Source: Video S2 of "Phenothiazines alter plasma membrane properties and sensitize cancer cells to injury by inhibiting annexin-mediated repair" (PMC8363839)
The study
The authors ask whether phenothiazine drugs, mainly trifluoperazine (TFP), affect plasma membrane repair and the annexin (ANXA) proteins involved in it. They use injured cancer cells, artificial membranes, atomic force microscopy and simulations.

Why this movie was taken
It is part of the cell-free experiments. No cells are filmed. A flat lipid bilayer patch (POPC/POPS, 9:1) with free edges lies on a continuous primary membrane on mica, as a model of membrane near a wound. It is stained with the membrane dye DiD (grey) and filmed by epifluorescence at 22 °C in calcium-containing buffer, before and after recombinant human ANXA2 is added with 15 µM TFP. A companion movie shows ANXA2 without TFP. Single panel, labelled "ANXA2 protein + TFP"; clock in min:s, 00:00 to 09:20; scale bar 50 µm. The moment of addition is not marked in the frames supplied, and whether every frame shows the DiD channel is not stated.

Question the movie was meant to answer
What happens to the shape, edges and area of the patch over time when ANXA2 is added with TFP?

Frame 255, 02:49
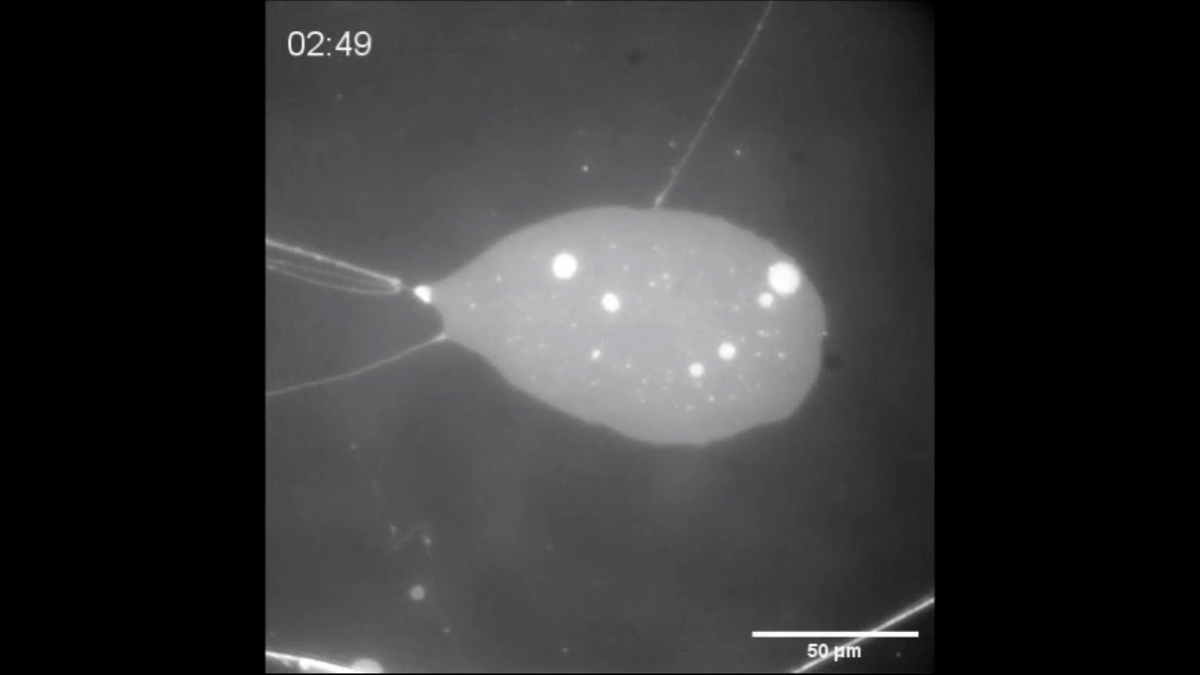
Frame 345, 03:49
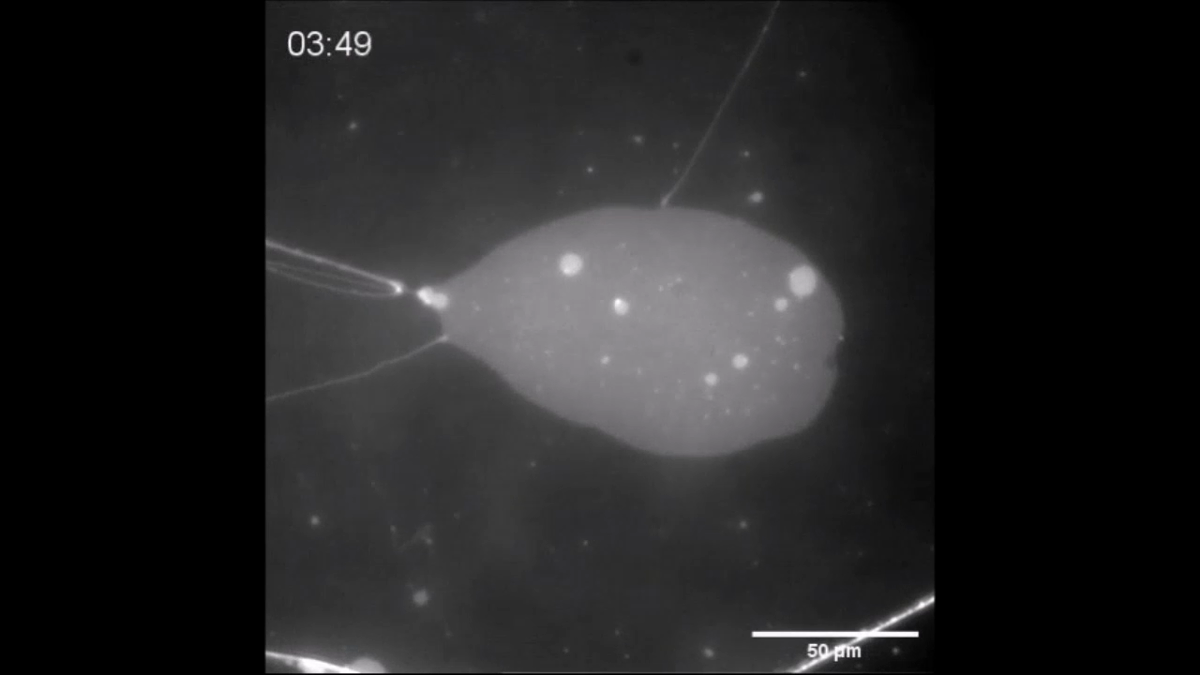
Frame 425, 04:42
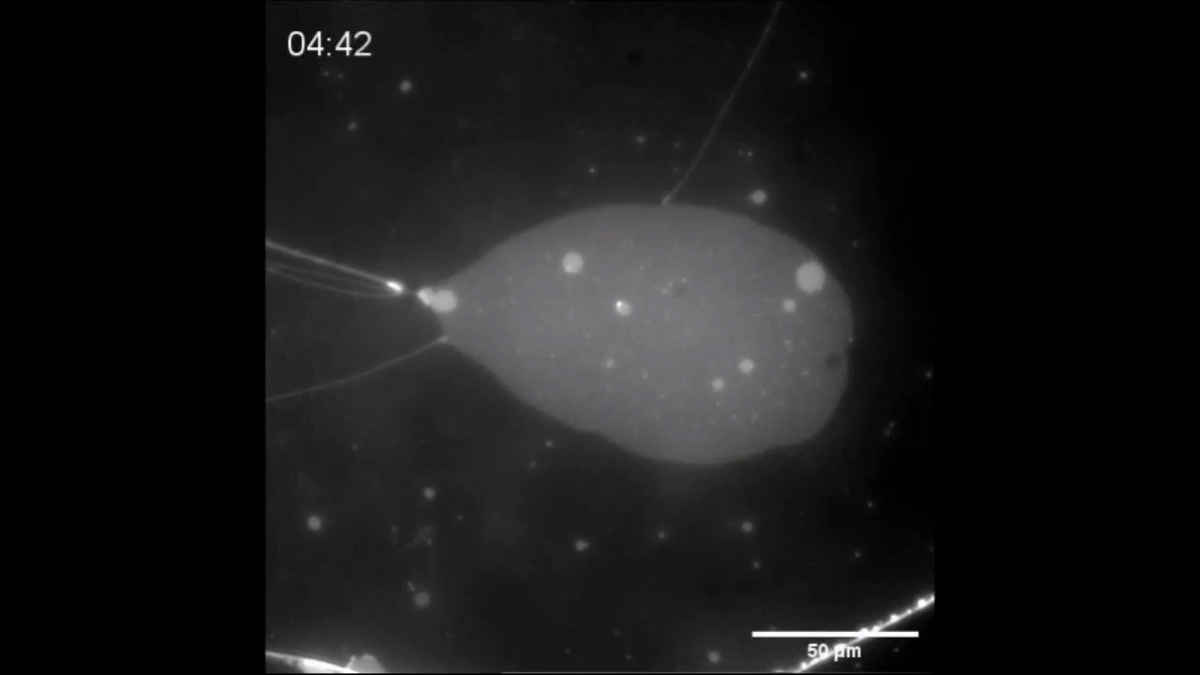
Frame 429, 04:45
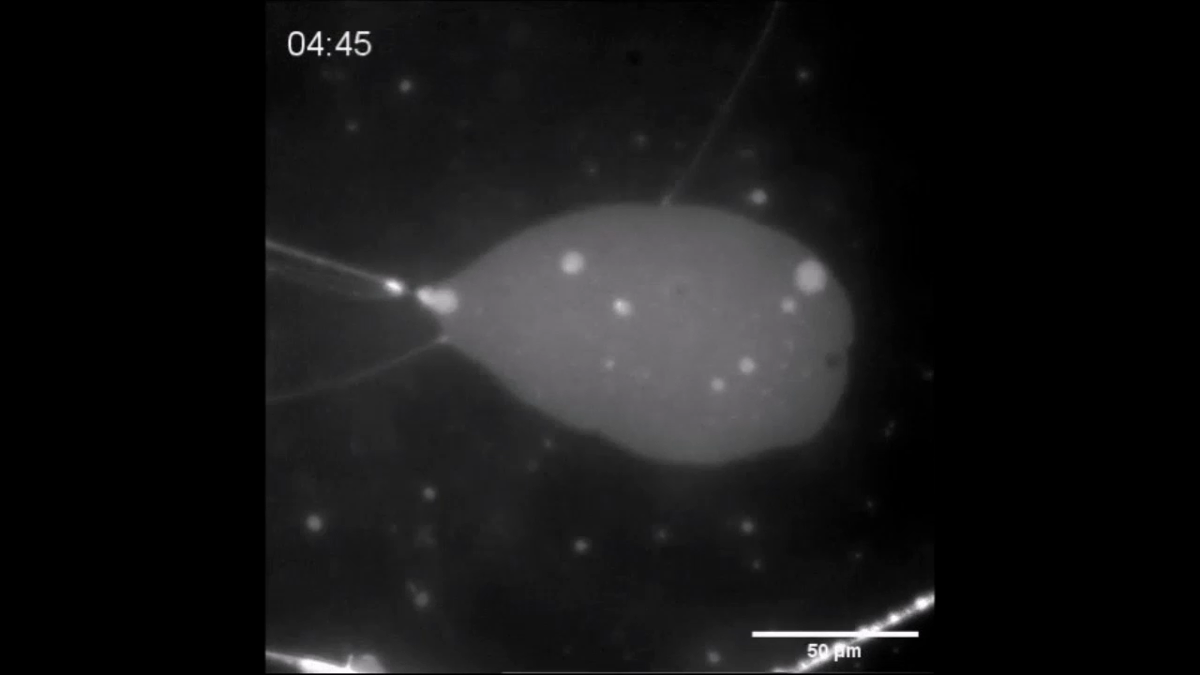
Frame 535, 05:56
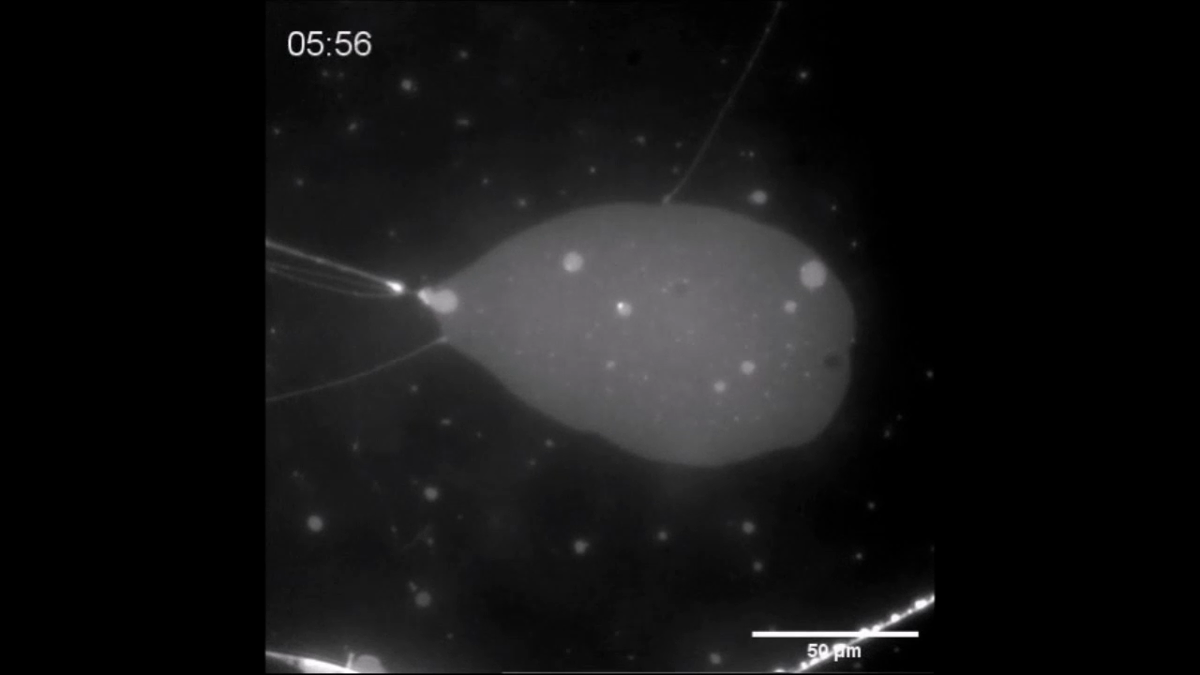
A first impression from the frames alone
The patch reverses from shrinking to spreading, and ends larger than it started while its blebs keep their diameter. Seen: the patch loses area as round bodies grow (02:22-02:49). Its flat edge then advances past its starting position until about 05:56, and embedded bodies move outward further the farther they lie from the narrow end, so the sheet stretches rather than slides. Established: in earlier work ANXA2 blebbing goes with continuing edge retraction. Inference: something adds area or lowers the resistance to spreading, such as TFP wedging among lipids, vesicle fusion, lipid moving up from the primary bilayer, or lipid returning from folded blebs. A net gain of area is not explained by TFP simply blocking ANXA2.

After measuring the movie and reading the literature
Drug-treated membrane patch dips, then spreads
In the one movie of its kind, a flat membrane patch given a repair protein plus the drug trifluoperazine lost about 6% of its area while blebs grew, then spread to 11-15% larger than it began, most simply through the drug-driven membrane expansion the paper itself reports.

A flat lipid patch with free edges should shrink when annexin A2 pulls it into blebs. In Video S1, with annexin A2 alone, it does: area falls from 213 to about 92 thousand pixels by frame 561. In the single movie with trifluoperazine added, the patch behaves differently. Its area is flat for 90 s, rises about 2%, drops to 0.94 as blebs grow, and then spreads to 1.11 by 05:56 and about 1.14 by 07:45. A second segmentation agrees.

The spreading is not drift or a scale change. Twenty-one spots on the patch give an areal stretch of 1.22 (95% 1.16-1.27) between frames 257 and 441; seventeen spots around it give 1.01. Displacement grows from the pinned neck to the broad end, so the sheet stretches, though not uniformly. One part of the observation fails: the blebs do not keep their diameter. Five of five measured blebs narrow by 14-24% between frames 299 and 519, while a spot off the patch and the sharpness of the patch edge do not change accordingly. The narrowing then stops, and the largest body later widens.

What supplies the area cannot be tested here, because no drug-only or buffer-only movie is supplied. Treated as spheres, the narrowing blebs could return about a fifth of the gain (inference). Arriving dyed lipid should raise patch dye content; it does not, but bleaching weakens that test. The simplest explanation is drug molecules wedging among lipids.

That explanation is already in the paper. Trifluoperazine alone enlarges patches to about 1.09 at 5 min and 1.19 at 10 min (Figure 4D), simulated membrane area rises 7.6%, and the Discussion attributes the expansion to intercalation. Annexin A1 plus drug reaches about 1.2 (Figure 3A). Two results go the other way: the published mean for annexin A2 plus drug stays near 1.0, and the annexin A4 plus drug movie does not spread. So this patch may not be typical.

The dip and reversal are not described. The paper says shaping was completely inhibited, yet round bodies form as area is lost. Earlier work shows annexin blebs drawing material from a patch while its edge retracts. But annexin need not be the cause: bright bodies also appear with 7 µM drug alone, and the GFP image shows no visible annexin on this patch.

Verdict: a real reversal with a net gain, in one patch of one, whose likely main cause the paper already reports.

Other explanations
1. Lipid returning from blebs: 5 of 5 blebs narrow while the patch spreads. As full spheres they could return about 220 µm2, against about 1,050 µm2 gained over frames 299-519, so about a fifth. It cannot alone push area above the start. Likely minor contributor 50%, main cause 5%.
2. Lipid from the primary membrane or fusing vesicles: both should carry DiD, so dye content should rise; it does not. Weak test: bleaching and unknown contrast. Spots gather on the surroundings in this period. Main cause 15%.
3. Drift, zoom, glare or display scaling: outside stretch is 1.01 and two segmentations agree. Rejected, under 3%.
4. Buffer or liquid-addition effect: area was flat for 90 s before the first change, but no buffer-only control exists. Main cause 7%.
5. Origin of the blebs: remaining ANXA2 activity or TFP alone. With 7 µM TFP and no annexin, bright round bodies appear in Fig. 4A, and the 04:30 GFP image shows no visible ANXA2 on this patch. Undecided, about even.

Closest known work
Nearest: PMC8363839 (source, opened): same patch system, same drug-driven spreading, same explanation. Left as undescribed: the dip before spreading and bleb narrowing during it, in one patch. PMC6037701 (opened, passages): ANXA1/2 blebs draw material from the patch, whose edge retracts because area is conserved; same as the early dip, but no drug and no recovery. PMC13158409 (opened, passages): chlorpromazine thins POPC and POPC/POPS bilayers with slightly larger area per lipid; same mechanism, no patch spreading in the passages read. PMC10701681 (opened, passages): review repeating TFP thinning and annexin inhibition. PMC5696365 (search result only): annexin A4/A6 curvature from free edges. Broniec et al. (TFP enlarging lipid area in monolayers) is known here only as cited in the source.

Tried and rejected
A first radial segmentation by steepest gradient was captured by blebs and text, and a first dynamic-programming script returned nothing; both were replaced. The watershed for S4 follows the outline only to about frame 837 and also swallows a neighbouring disc, so only 'no clear gain' is claimed. The Otsu mask for S1 fails after frame 561. Whole-image brightness was not used as a lipid measure because of bleaching, glare and black clipping. The steepest-edge bleb diameter jumps between frames for two blebs, so the half-maximum values are quoted.

